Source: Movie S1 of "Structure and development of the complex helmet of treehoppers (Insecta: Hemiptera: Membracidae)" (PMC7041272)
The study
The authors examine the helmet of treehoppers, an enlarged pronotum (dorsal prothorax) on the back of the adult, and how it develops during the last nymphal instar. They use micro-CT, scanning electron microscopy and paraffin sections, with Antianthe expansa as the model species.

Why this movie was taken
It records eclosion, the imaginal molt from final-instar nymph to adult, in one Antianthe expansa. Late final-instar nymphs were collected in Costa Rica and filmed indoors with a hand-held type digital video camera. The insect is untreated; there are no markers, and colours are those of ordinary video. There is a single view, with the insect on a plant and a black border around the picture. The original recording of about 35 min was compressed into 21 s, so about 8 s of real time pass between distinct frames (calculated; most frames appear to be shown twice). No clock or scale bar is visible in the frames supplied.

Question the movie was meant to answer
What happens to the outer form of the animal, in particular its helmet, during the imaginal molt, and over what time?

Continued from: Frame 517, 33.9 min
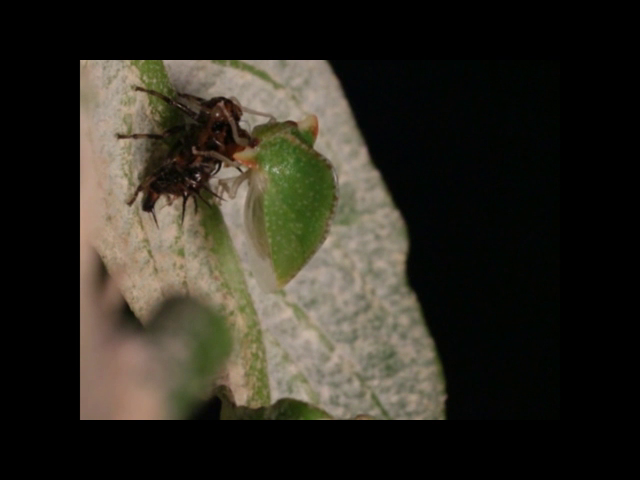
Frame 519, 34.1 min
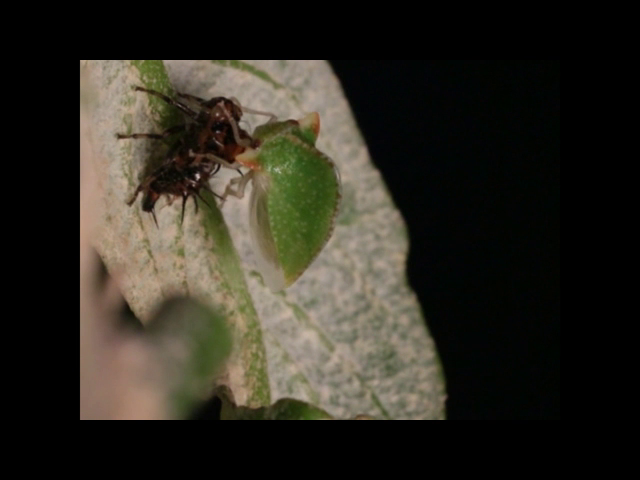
The adult is shifting its stance on the old skin rather than reshaping its helmet. The rear of the body swings slightly away from the skin, a little by 34.0 min and mostly by 34.1 min, while the skin and leaf stay still. The wings and helmet tip move together and keep nearly the same spacing, and the crest holds its curve, so this is a tilt of the whole body and not further downward swing of the posterior process.

The legs probably drive it. The leg reaching below the near horn bends and spreads more openly, and the foot on the old thorax shifts slightly, while another leg keeps its hold on the old head. Repositioning the body this way needs legs firm enough to push, although passive sway could add to it.

The helmet tilts without visibly buckling, which fits a wall now taut or stiffening, but pressure alone could hold it. No darkening is apparent yet.

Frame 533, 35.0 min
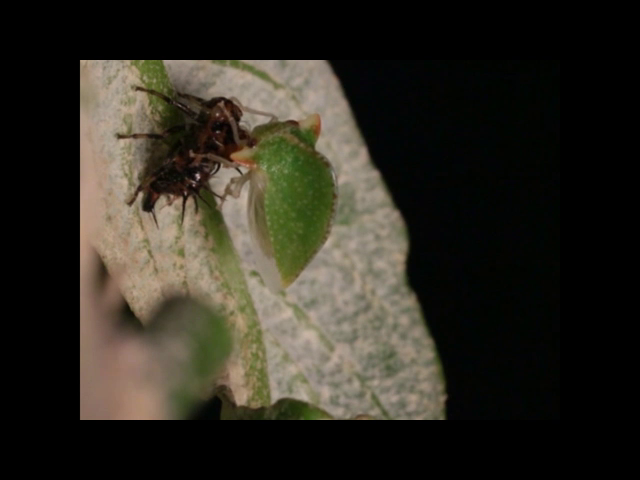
The adult settles into its new stance and then hangs still, with its helmet in essentially final outer form. By about 34.4 min the body shifts slightly toward the old skin and seems to roll a little: the near horn moves toward the skin and the crest edge follows, while the far horn hardly moves. A small leg adjustment probably causes this, though passive settling would look similar. The footholds then persist, and the even crest curve and eye-level horns show no further growth.

This plateau supports the idea that expansion has essentially ended once the packed folds were taken up. Most visible helmet growth fell between about 18 and 33 min, after the body was free, first lengthening the posterior process and then filling and lowering it. So rapid a change favours hydraulic unfolding of preformed cuticle over new tissue growth. The wings remain translucent and the body undarkened, so pigmentation and hardening probably continue beyond the recording.

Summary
The imaginal molt hands support from the old skin to the new body and then inflates soft, packed cuticle. At 0 min the adult pronotum was already emerging through an open split while the nymphal legs anchored the skin and the abdomen pumped. By about 4 min the head was free. By 9 min the wings and at least some legs were out, and the adult leaned back, held by its abdominal tip. It hung head-down until about 14.5 min, flexing its legs in bouts, probably while they stiffened. It then curled up, with one brief relapse, gripped the skin and freed its abdomen by 17.4 min.

Expansion followed. The near forewing lengthened about 1.7-fold by 22.4 min, while the helmet's eye-to-tip distance grew by only about a quarter. From 22.4 to 26.8 min the posterior process plumped and lifted. It then swung down over the wings, and the crest became an even curve by about 33 min. Hemolymph pressure probably drove this unfolding, although pressure itself was not seen. Shape had stabilised by 35.0 min without visible darkening.

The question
The movie answers the question clearly for outer form and timing in this one animal, but only partly for mechanism. The helmet emerges as a short, creased hood with a dark-streaked tip and does not lengthen during extraction: in similar side views its eye-to-tip distance is about the same at 4.6 and 17.9 min. Its main transformation takes about 15 min, from roughly 18 to 33 min. It first lengthens about 1.6-fold, by 26.8 min, then deepens and swings down into the smooth, convex helmet that covers much of the wings by 35.0 min. The filmed molt takes about 35 min, but its start was missed. The speed favours unfolding of preformed cuticle, and in treehoppers the pronotum is known to develop complexly folded under the last nymphal cuticle (PMC9174728). Because there is one view and the body turns, folds, true dimensions and any cuticle stretching cannot be measured.

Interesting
First, the wings lengthen before the helmet fills, and the posterior process lifts before it swings down. The study's movies of *Umbonia* and *Poppea* also show wings near full length before the rear of the helmet finishes filling, so the wing-first order is not peculiar to this animal. Hemolymph may be routed sequentially, or the folds may differ in stiffness. I am confident of the order, less so of the cause. Multi-view filming with pressure recording, or micro-CT of animals fixed at each stage, could test this.

Second, the helmet is strongly pigmented before it expands. Its dark streaks then vanish and pale spots spread evenly across it. Packing may concentrate preformed pigment, and the spots may be pits or hair bases. I am moderately sure pigment precedes expansion, but unsure what the spots are. Tracking individual spots and matching them to SEM would map local strain.

Third, the legs bear weight by 17.4 min, while wings and helmet are still expandable. Leg cuticle may stiffen earlier, though stronger muscle activity could also explain the grip, and the pause before it may also serve to swallow air, as in cicadas (PMC10113369). I am moderately sure that the legs stiffen first. Indentation of leg and helmet cuticle over time, with bursicon signalling blocked, could separate these.

